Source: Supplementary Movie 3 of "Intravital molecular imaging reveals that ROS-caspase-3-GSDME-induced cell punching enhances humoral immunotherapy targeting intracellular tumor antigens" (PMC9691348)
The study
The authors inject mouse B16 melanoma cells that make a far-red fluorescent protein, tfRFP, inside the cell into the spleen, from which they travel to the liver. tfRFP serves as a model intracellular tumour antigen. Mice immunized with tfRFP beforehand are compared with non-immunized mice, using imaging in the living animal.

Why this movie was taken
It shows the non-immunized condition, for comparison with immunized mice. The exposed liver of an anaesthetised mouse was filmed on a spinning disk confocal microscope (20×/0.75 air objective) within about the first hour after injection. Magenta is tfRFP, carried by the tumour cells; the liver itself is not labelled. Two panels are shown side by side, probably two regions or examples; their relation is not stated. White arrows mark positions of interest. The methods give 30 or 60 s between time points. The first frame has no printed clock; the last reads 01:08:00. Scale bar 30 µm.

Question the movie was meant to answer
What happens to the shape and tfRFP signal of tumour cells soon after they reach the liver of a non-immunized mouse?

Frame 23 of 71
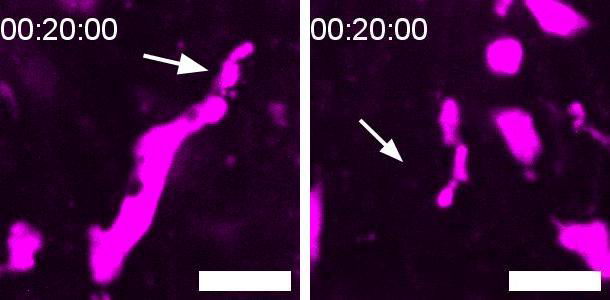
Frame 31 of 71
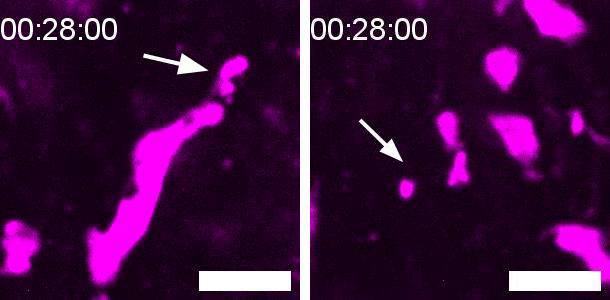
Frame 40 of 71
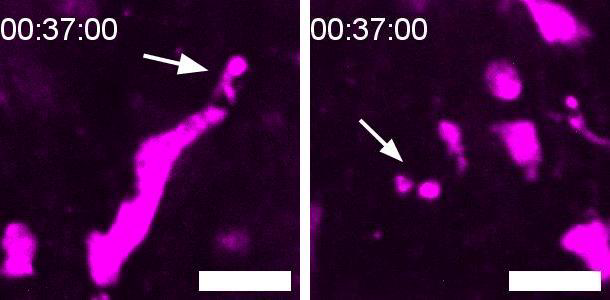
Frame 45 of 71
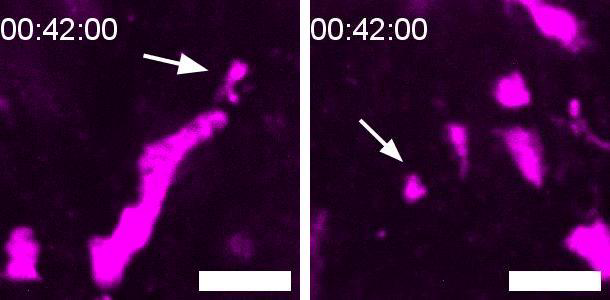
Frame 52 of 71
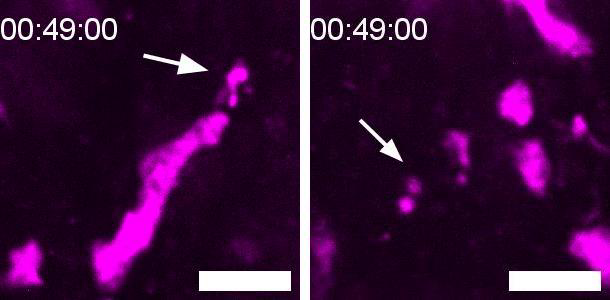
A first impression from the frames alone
A whole arrested cell resumes slow directed travel of about 15 µm, starting about a quarter of an hour after lodging. Seen: the round upper cell holds its place from about 3 to 14 min, then advances toward the broad cell by roughly 15-17 µm until about 48 min (near 0.5 µm/min), then stops. The broad cell later shifts less, roughly 8-10 µm, the same way. A small faint spot lower in this panel, at nearly the same site as a baseline spot, moves only about 1-2 µm along this axis, so simple drift does not explain the movement. The notes describe only this cell's shape changes. The remnants of the neck above the cell fade at about the time travel begins. Inference: loss of an upstream tether, a slow pressure-driven creep or active amoeboid movement would each fit. The speed is compatible with cell crawling and far slower than the passive slides of the first minutes.

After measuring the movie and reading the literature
One lodged tumour cell creeps after neck breaks
In the liver of a living mouse, one tumour cell that had been stuck for about a quarter of an hour parted from a strand of material behind it and then crept about 12 micrometres in half an hour, while the surrounding liver itself shifted about 5 micrometres the same way; what drove it is untested.

The cause of this movement cannot be tested in these movies: neither vessel nor blood flow is labelled here, there is no inhibitor, and focus cannot be checked. What can be tested is whether a stuck tumour cell really moves again. In the right panel, one of four measured cells clearly does.

The round cell stays put from 3 to 14 minutes, then travels about 17 µm down the panel in some 35 minutes and stops. Its two edges move together. The first reader saw this correctly, but the control offered with it fails. The faint low spot hardly moves, yet the liver near the cell does: 7 px on its left and 13-14 px on its right, over almost the same interval. A fit puts local tissue motion near 5 µm, with correlation dropping to about 0.45, so I allow 2 µm either way. Net travel is 11-13 µm, about 0.35 µm/min. Without registration, the gap to the broad cell falls from 11.2 to 5.4 µm, though it later varies between 4.4 and 7.5 µm. The broad cell shifts about 7 µm net but loses area and partly returns. Two other cells move about with the tissue.

A bright neck behind the round cell fades from 166 at frame 14 to background by frame 21, and net motion begins between frames 17 and 21. I favour passive creep after the neck parted, at 0.40. Against it: the neck also dimmed at frames 8-9 without travel, the advance is steady, and the cell stops when the tissue does, 5 µm short of its neighbour. Out-of-plane or tissue motion as main cause (0.35) stays close behind, because cell area and texture change. Crawling (0.20) fits the speed and a tapered front in frames 31-38, but the cell is rounded for the first 12 minutes of travel.

No other movie shows neck break followed by creep; I did not test necks elsewhere. In S5 one of four larger cells moves about 37 µm with still tissue, but shrinks as it does. Shifts of 2-8 µm in S2, S4 and S6 are small, partly uncorrected, or mixed with reshaping.

The source figure of this movie shows only the left panel, and the text read discusses particles. The nearest paper opened describes abrupt trapping of tumour cells in liver sinusoids without later advance in the passages read. What is left as new is one measured case. It is plausible, mechanically unsurprising, and in need of repeats with labelled vessels.

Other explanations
1. Tissue deformation or out-of-plane shift along a tilted vessel as main cause (about 0.35; as a contributor of about 30% it is measured). For: same start and stop as tissue, deforming field, falling texture correlation, changing cell area. Against: flanking tissue moves 7-14 px (up to 19 px in the direct match) against 53 px; gap roughly halves; neighbours move about with tissue. Out-of-plane motion cannot be excluded from one displayed plane or projection.
2. Active crawling (about 0.20). For: 0.35 µm/min is slow-crawl speed; tapered front in frames 31-38; steady advance. Against: rounded for the first 12 min, no lasting front.
3. Reshaping, not travel (about 0.05 for the round cell; serious for the broad cell). Against: both edges move together.
4. Repeated or spliced frames: rejected in the travel window.

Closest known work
Nearest opened: PMC2364062, mouse liver intravital: C26 cells stop abruptly by mechanical trapping at sinusoid entrances; arrested EL-4 cells never seen to detach. Same: arrest in liver sinusoids. Differs: no slow advance after arrest in the passages read. 
PMC5613480 (opened): melanoma in adult zebrafish, size-restricted arrest, migration after extravasation, days later; cites migratory cells in mouse liver pre-micrometastases. 
PMC8222393 and PMC13115945 (not opened, abstracts): flow-driven endothelial remodelling; B16 rolling and arrest under shear in vitro. 
Left as new: a single measured slow advance within the first hour, following the parting of a neck. The search was narrow (titles and abstracts of open papers).

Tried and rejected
Single-spot drift control in the finding: rejected, field deforms. Pure in-plane tissue motion: rejected, about 30% of travel. Spliced frames: none in travel window. Broad cell as second example: not accepted (area loss, later return). Downstream direction from earlier arrivals: dropped as proof, since those entered along a neighbouring path. Stop by contact with the next cell: dropped, as a gap of about 5 µm remains and tissue stops then too. Tether release in other movies: not tested. Flow, inhibition, focus reference: cannot be run.

